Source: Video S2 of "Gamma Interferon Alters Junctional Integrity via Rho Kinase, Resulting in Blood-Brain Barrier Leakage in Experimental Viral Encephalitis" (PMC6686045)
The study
The authors use reovirus-infected newborn mice and cultured mouse brain endothelial cells to study the blood-brain barrier during viral encephalitis, and test what interferon signalling and Rho kinase (ROCK) do in it.

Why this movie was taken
It is the IFN-γ condition of a live-imaging set that also has vehicle and IFN-γ plus ROCK inhibitor (Y-27632) movies. Confluent bEnd.3 cells (a mouse brain endothelioma line) were treated with IFN-γ for 24 h, then given fresh medium with IFN-γ and SiR-Actin, a live stain for the actin cytoskeleton (white). Confocal images were taken every 3 min for 36 min. Three separate samples are filmed; the printed labels (IFNg #1 at the start, IFNg #3 at the end) and the 39 frames suggest they play one after another, the clock restarting at 0 min for each. Red arrowheads, added by the authors, point to actin stress fibres. Scale bar 50 µm.

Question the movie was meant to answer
How do the actin cytoskeleton and the cell layer behave over about half an hour in IFN-γ-treated brain endothelial cells?

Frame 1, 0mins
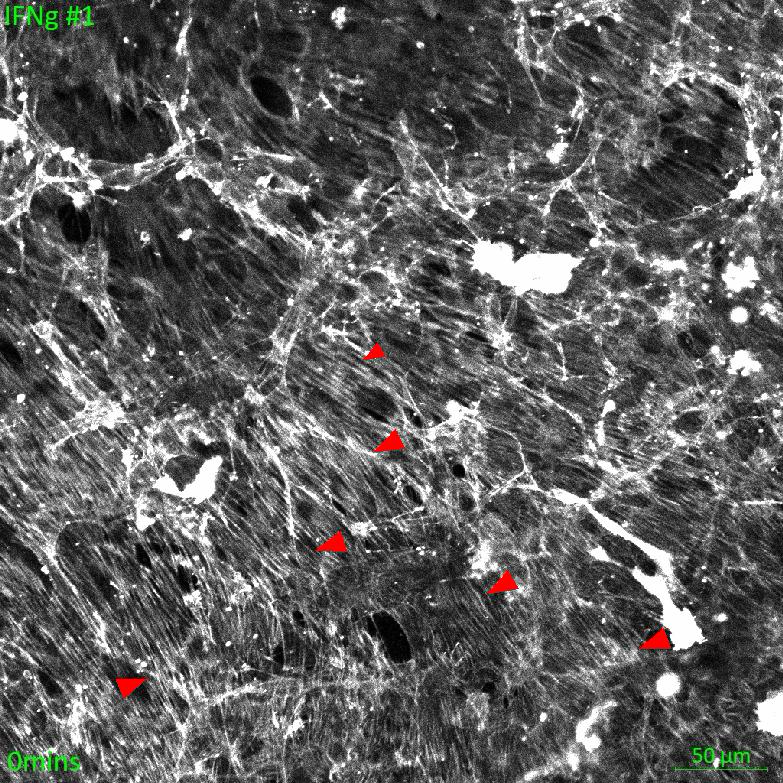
Brain endothelial cells form the blood-brain barrier by sealing to one another through tight and adherens junctions, which are anchored to a cortical belt of actin. Barrier strength depends on a balance: junctional actin holds neighbours together, while stress fibres, bundles of actin and myosin II, pull inward on those contacts. In endothelium generally, Rho kinase (ROCK) shifts the balance toward pulling by raising myosin light-chain phosphorylation. The experiment asks whether IFN-γ puts bEnd.3 cells into this contractile state, and whether the layer moves or opens as a result.

After 24 h of IFN-γ, the cells already carry abundant stress fibres. SiR-Actin, which binds filamentous actin, shows dense parallel cables at the arrowheads, with similar alignment over long stretches, so neighbouring cells may be mechanically coupled. Thicker, irregular actin bands, probably cell borders or overlapping edges, surround broad cells with dimmer interiors. The layer is still largely continuous, but a few smooth dark ovals, about 20-30 µm long, are almost free of actin signal, at roughly a tenth of the typical level. They are therefore more likely small openings or very thin spots than nuclei, which in actin-stained cells usually keep some signal from the cortex above and below. The intensely stained compact bodies are probably contracted or dying cells. One frame shows organisation, not tension; movement must reveal that, and the vehicle movie must show what IFN-γ added.

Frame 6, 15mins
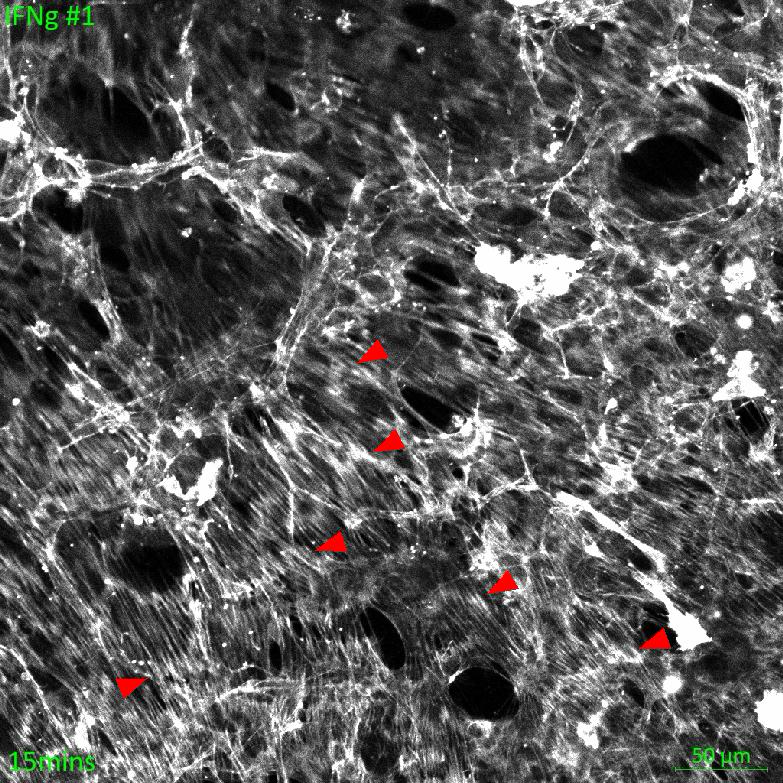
The IFN-γ-treated layer is opening up: within 15 minutes, smooth-edged, actin-free areas appear and widen at many sites, while the thick actin bands around them shift only about 3 µm. The stress-fibre fields deform mainly along their own fibres. By 15 min about a third of the tracked patches have shortened by more than 5% in that direction and others have stretched, with almost no net change. Tension therefore seems to be redistributed and released locally, by contraction, retraction or tearing, rather than by the whole sheet shortening. One opening low in the layer starts as a small spot, reaches about 20 µm by 9 min, barely changes until 12 min, then nearly doubles in width in the next 3 min. Near the curved thick band, slits between parallel stress fibres merge into a large hole just as abruptly, as if remaining tethers had given way.

Actomyosin pull is the probable cause, since several openings are lens-shaped along the fibres, but ROCK dependence needs the inhibitor movie. The new areas grow too fast and too large to be nuclei. Without a junction marker, they could be gaps between cells or holes through thin cells; focus drift may add to the smaller ones.

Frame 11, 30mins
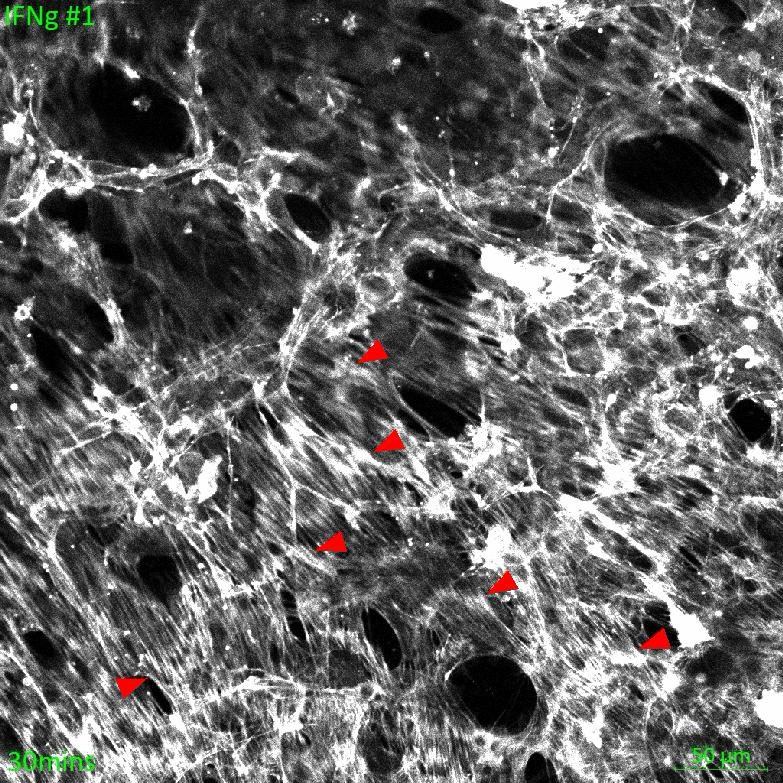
The layer keeps opening, but individual openings now behave differently. The large hole low in the layer widens from about 37 to 45 µm within 3 min, then creeps toward 50 µm. This fast-then-slow growth fits elastic recoil after a local failure, slowing as the rim or remaining attachments take the load. The hole inside the curved actin band also slows after about 24 min, reaching about 65 µm. The upper-left opening clears abruptly between 27 and 30 min, when the strands crossing it let go and leave a smooth oval, and new slits appear among aligned stress fibres.

At the right-hand opening, cables crossing the gap thin out or shift to its edges as the actin-dense body beside it shrinks from a broad triangle to a compact lump by 21-24 min, shedding blobs. That fits a contracting or dying cell pulling out an attachment.

The opening left of the stress-fibre field loses about a third of its area from 18 min as a faint, smooth-fronted veil of actin covers its upper side, so a cell lamella is probably spreading in. Brightness rises, then steps down again around 27 min, so it does not establish new stress-fibre assembly.

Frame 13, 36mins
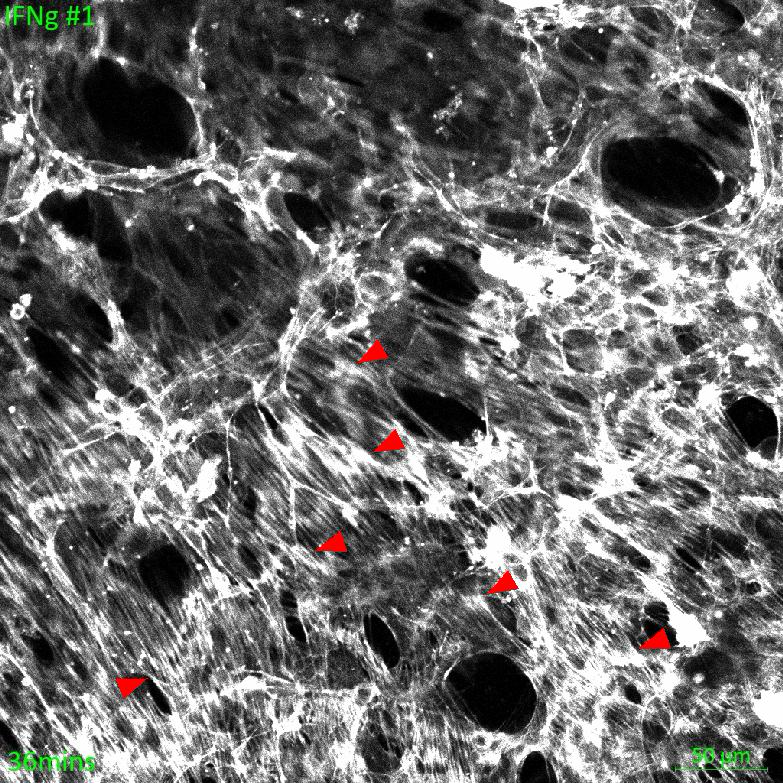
The layer is settling into a patchwork: the oldest large openings have stopped growing while younger ones still widen. The low hole stays near 50 µm and the hole inside the curved band near 65 µm, which supports recoil that ends once the rim carries the load. Neither visibly reseals.

Elsewhere attachments are still yielding. The right-hand opening widens from about 23 to 28 µm, with thin actin strands left along its edge, and the lens-shaped gap among the central stress fibres lengthens toward the bright actin mass at its end. The upper-left opening also enlarges and loses its last actin-bright remnant.

The opening left of the stress-fibre field reverses: the actin veil over its upper side draws back and the hole regrows from about 21 to 26 µm wide. The lamella probably spread in without gaining a firm hold. Along the fibres, the stress-fibre fields have continued to deform: more than 40% of patches are now over 5% shorter than at 0 min, while patches elsewhere are stretched. Over 36 minutes, stress fibres persist and contract locally as gaps form, consistent with contractile failure but not proof that IFN-γ or ROCK causes it.

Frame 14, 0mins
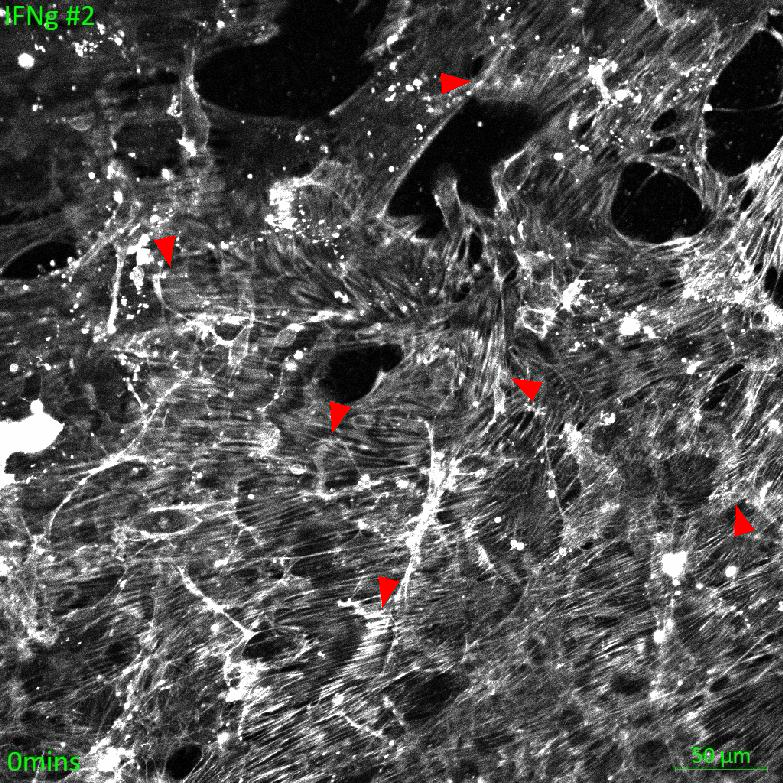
The film moves to a second IFN-γ-treated sample, so differences from the last frame are not changes over time. This layer is already broken when its clock starts: large actin-free openings, two of them about 100 µm long, lie among cells in the upper half, while the lower half remains mostly continuous and packed with aligned stress fibres. Light exposure during filming therefore cannot be the sole cause of gaps, although handling and the dye remain possible contributors.

The gap margins look mechanically loaded. A long, nearly straight actin-rich edge borders one large gap, the nearby hole about 50 µm wide is smooth and rounded, and a thin strand spans the opening at the upper right, probably a surviving tether. A narrow cell process reaches into the gap with the straight edge; it could be retracting or spreading, and only later frames can tell. Scattered actin-bright specks may be fragments of dying cells or dye aggregates.

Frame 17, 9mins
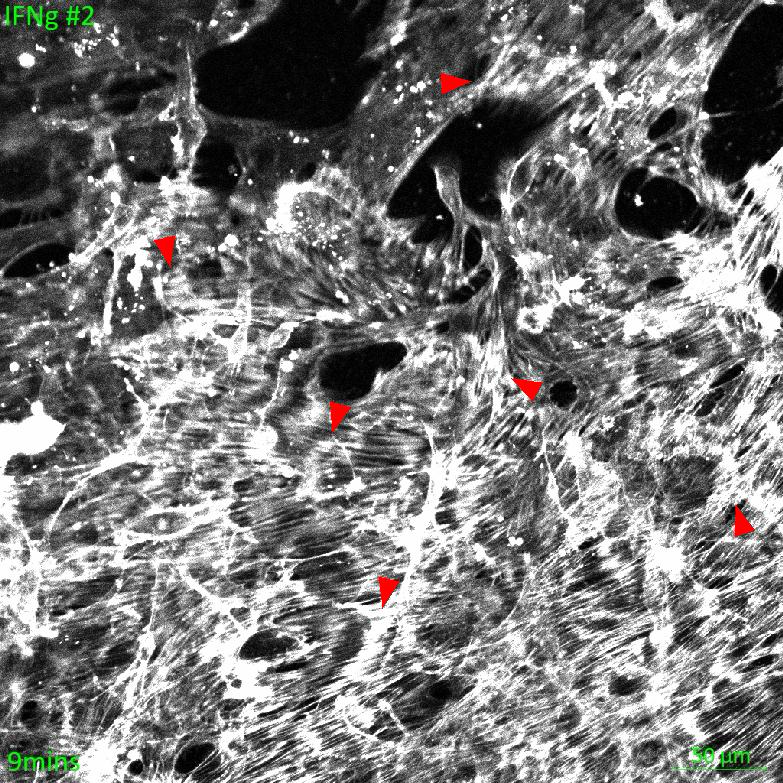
The second layer is still failing, both by new local breaks and by slow growth of its largest gaps. Beside an actin-rich border under the top-left gap, an opening about 25 µm wide appears between 6 and 9 min in cell area that was thin but intact. Another, about 15 µm, opens among the stress fibres in the same 3 min. Such speed and rounded rims suggest that a thin region under tension ruptured and recoiled, as in the first sample; crawling cells would probably open it more gradually. Meanwhile the top-left gap gains about 15% in area, which is about as much open area as the new breaks add together.

Other attachments yield slowly. Slits between the fibres at the base of the narrow process widen frame by frame, leaving strands as tethers. The process thins but its tip barely moves, so it probably remains anchored.

The 50 µm hole does the opposite: its rim moves inward on all sides and it loses at least a fifth of its area in 9 min, so closure by a contracting rim or spreading cells is under way there. Faint actin blurs the upper-right margin of the straight-edged gap, from cell spreading or focus drift. Overall brightening may reflect dye uptake or imaging conditions, so it does not show stress-fibre assembly.

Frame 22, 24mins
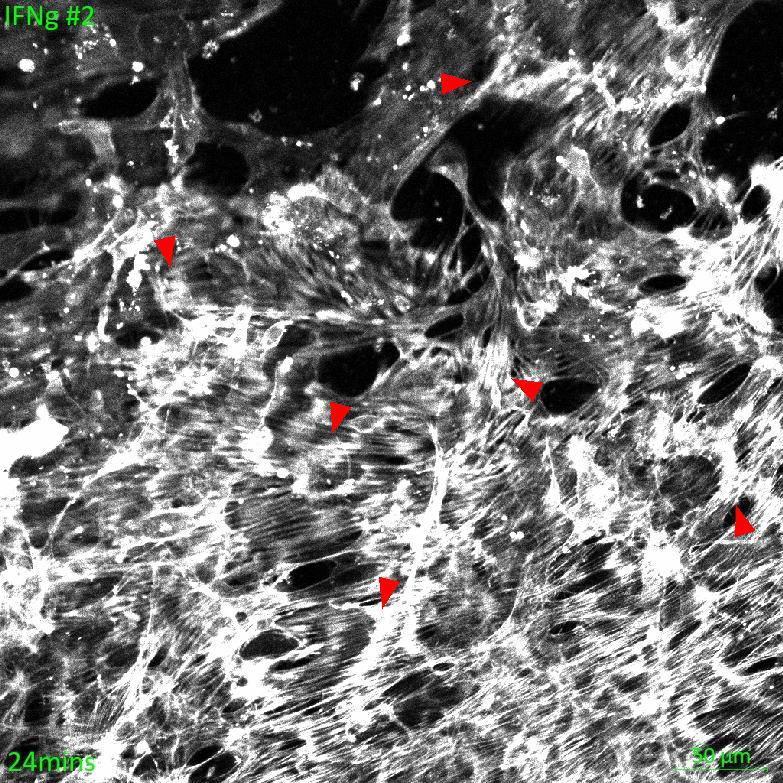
The second layer is now opening mainly by slow yielding along its stress fibres, while one older gap closes steadily. The small opening beside the central arrowhead widens steadily from about 14 to 30 µm, becoming oval along the fibres. The slit farther right opens into a lens of similar length. Such steady widening suggests attachments giving way in series under sustained actomyosin pull, so my emphasis on sudden rupture was too strong for this sample. New openings also appear by about 18 min, among fibres left of the lowest arrowhead and right of the 50 µm hole.

Slits at the base of the narrow process enlarge between surviving tethers. Its tip bends over but does not withdraw, supporting anchorage.

Meanwhile, the 50 µm hole has lost about half its starting area by 24 min. Its rim advances from all sides at a steady pace, and a thin perforated sheet of actin follows its upper margin. Neighbouring gaps in the same plane widen at the same time, so focus drift alone cannot explain this; a spreading lamella, a contracting rim, or both are likely. Actin also encroaches on the central hole's right end and the straight-edged gap's right side, where drift could contribute. The layer is therefore remodelling, with breaks still spreading while one hole shrinks.

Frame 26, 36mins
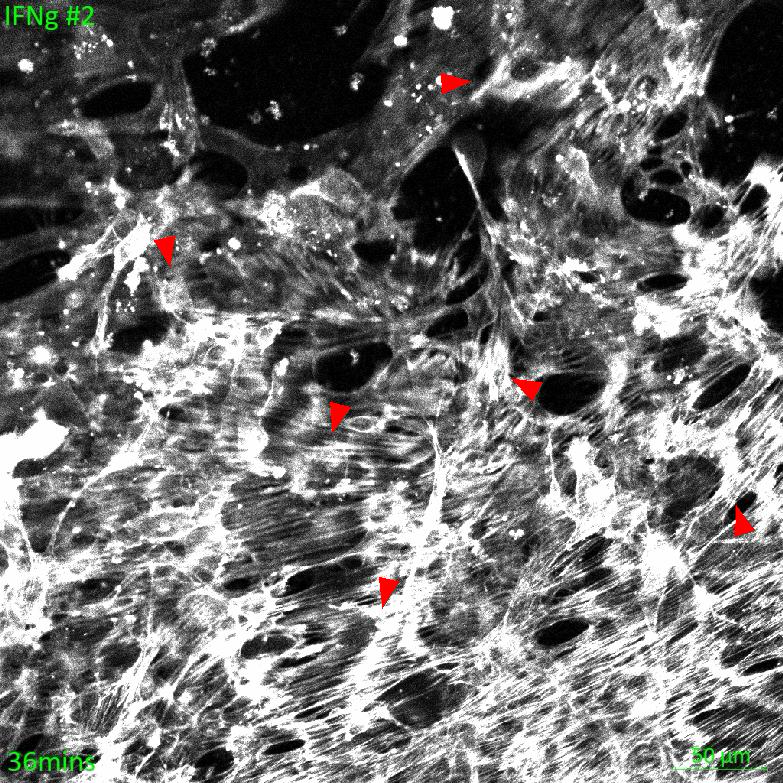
The second layer ends its recording with attachments still failing at new sites, while its earlier openings slow or, in one case, close. Among the lower-right stress fibres, a small slit opens abruptly between 27 and 30 min into an oval that reaches about 30 µm. At the left margin, slits merge into one broad opening, and a gap about 20 µm wide appears left of the narrow process. By contrast, the opening beside the central arrowhead creeps only from about 30 to 35 µm and the lens farther right barely changes, as expected if their rims now carry the load.

The narrow process straightens between 27 and 33 min: its bent, actin-dense edge becomes a taut, thin cable, while the faint flattened lobe at its tip stays against the far rim of the gap. The process therefore remains anchored and is probably pulled tight as the slits at its base widen.

The 50 µm hole keeps shrinking and has now lost about two-thirds of its starting area. Thin actin strands divide the sheet that has moved over its upper part, probably a perforated lamella spreading in. Breakage and closure thus coexist, without ROCK's role being tested here.

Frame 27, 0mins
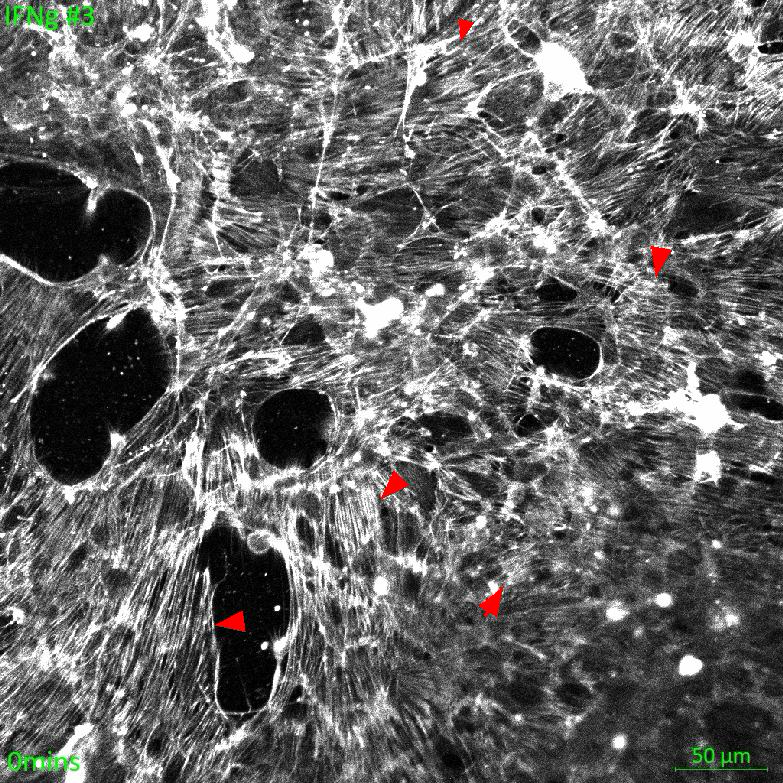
The film moves to a third IFN-γ-treated sample, so none of the differences from the last frame happened over time. This layer has also failed before its clock starts, but its openings are fewer and more sharply bounded than in the second sample. Several, from about 40 to 100 µm long, have smooth margins lined by a thin actin cable, as expected if the rim carries the load after a break. A contractile purse string closing the hole would look similar, so growth or shrinkage must decide.

Two opposing actin-bright stubs pinch the upper-left opening, probably the remains of a bridge that snapped and let two holes merge. The long opening lower down runs parallel to the dense stress fibres beside it, which fits separation between aligned, tensed bundles.

Elsewhere the layer is mostly continuous, with fibres converging on compact actin-bright bodies. The lower-right cells show dimmer actin and few distinct fibres, perhaps from weaker contractility or a different focal height.

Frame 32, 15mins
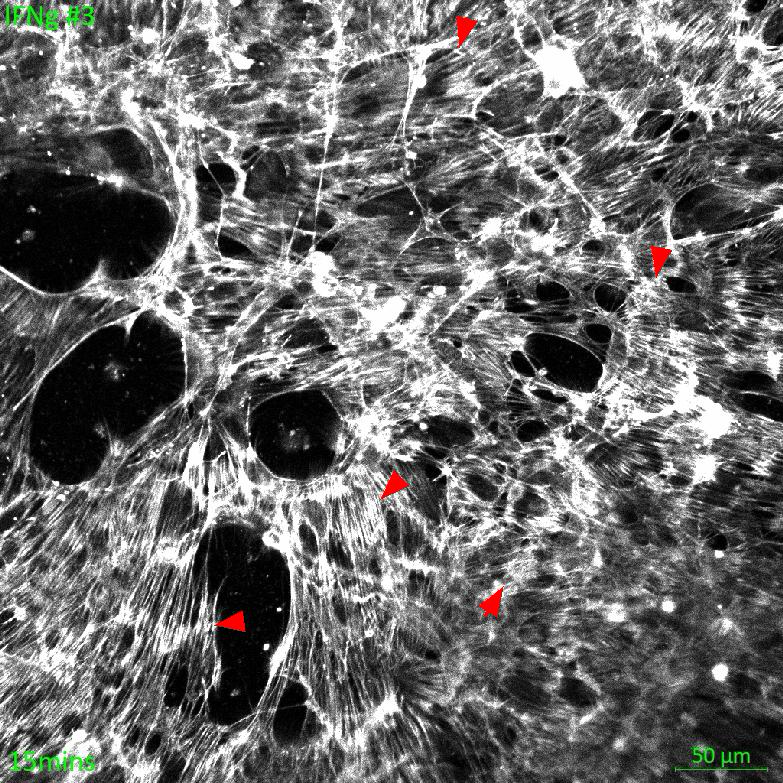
The third layer keeps tearing, mainly through new breaks near existing openings, while the rims of the large holes yield slowly. The two largest openings push their right edges out by roughly 12 and 8 µm, and the rounder hole beside them widens from about 41 to 48 µm. None closes, so their actin cables are probably load-bearing rims rather than effective purse strings.

The upper stub of the snapped bridge shortens into a nearly straight rim by about 9 min, as expected if tension absorbs a broken tether; the lower one persists as a blunt cusp.

Beside the long opening's lower end, a slit becomes a hole about 17 µm wide by 6 min, then elongates along the stress fibres. Around the right-hand hole, small openings multiply between thin actin strands, perhaps because each failure shifts load onto neighbouring attachments. Another gap, about 20 µm wide, clears near the upper-left hole between 9 and 12 min.

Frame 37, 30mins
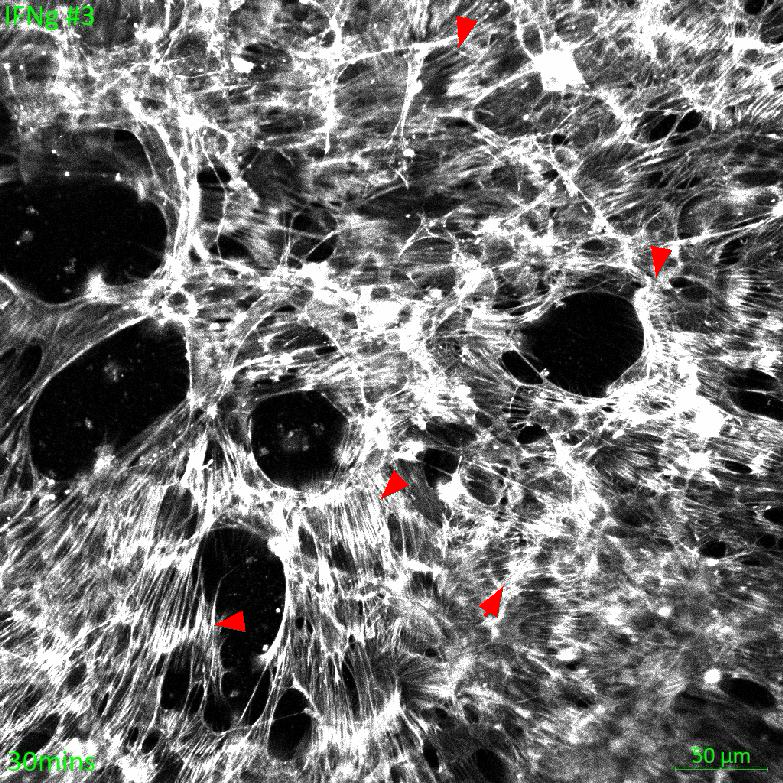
The third layer now shows how small tears become one large gap: the actin-rich bridges between neighbouring openings fail in sequence. The right-hand hole absorbs one neighbour by 18 min, leaving a cusp of broken bridge, and another by 21 min. The remnants then draw back into a smooth rim by 24 min. The hole grows from about 42 to 66 µm wide and more than triples in area, with little further widening after 24-27 min. This order supports my guess that each failure shifts load onto nearby attachments until a continuous rim carries it, although actomyosin as the driver remains inferred.

Near the central arrowhead, a gap clears from about 24 min and a compact actin-dense body appears beside it by 30 min, probably a collapsed attachment or contracting cell. New openings also appear at the lower right.

The older left-hand holes part ways. The two largest hold nearly constant in area, with only thin fringes of actin at their margins, and the rounder one still creeps outward to about 50 µm. Only the long opening loses ground, by about a tenth, as taut actin strands cross its lower end. Apart from that partial division, none of them is closing.

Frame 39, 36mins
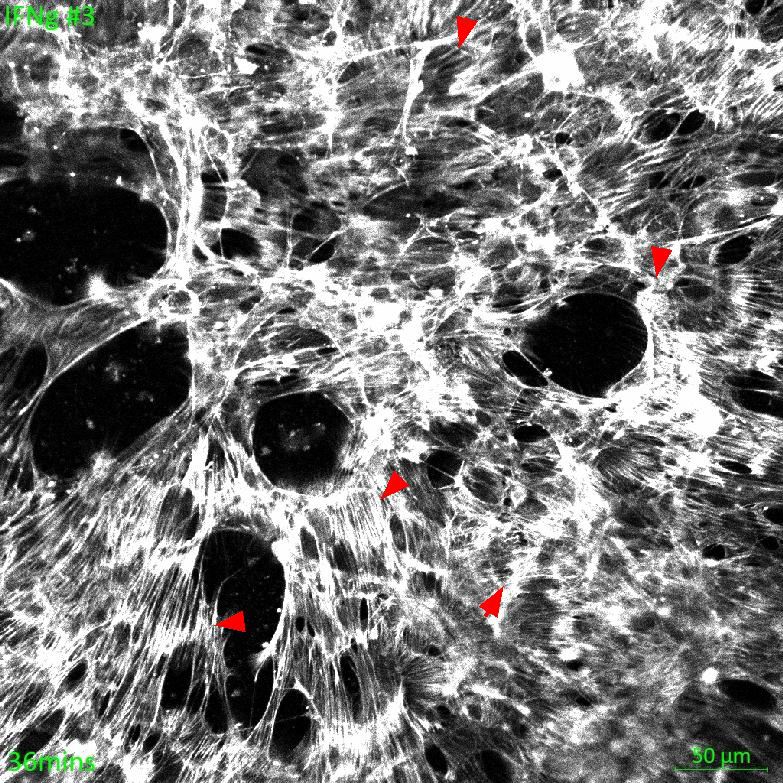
The third layer ends with its large holes held nearly steady while small separations keep appearing among taut stress fibres. The right-hand hole stays near 66 µm, and the thin bridge to its small neighbour survives, so sequential bridge failure has paused there, probably because the rim now carries the load. Below the central arrowhead, a narrow slit opens by 33 min and reaches about 15 µm long, while a longer one deepens beneath it. Both run along the fibres, as expected if aligned bundles part sideways under tension.

The compact actin-dense body beside the central gap is gone by 33 min, yet the gap persists; my reading of a collapsed attachment is therefore weaker, and a brief contraction or passing fragment fits better. Taut strands now divide the lower end of the long opening, which is partial cover, not closure.

All three samples thus keep dense stress fibres while gaps form and mostly persist. In each, roughly half of the tracked fibre patches end more than 5% shorter along their fibres while other stretches lengthen, so the fibre fields do contract locally as openings form. That is consistent with contractile barrier failure; attributing it to IFN-γ and ROCK requires the vehicle and inhibitor movies.

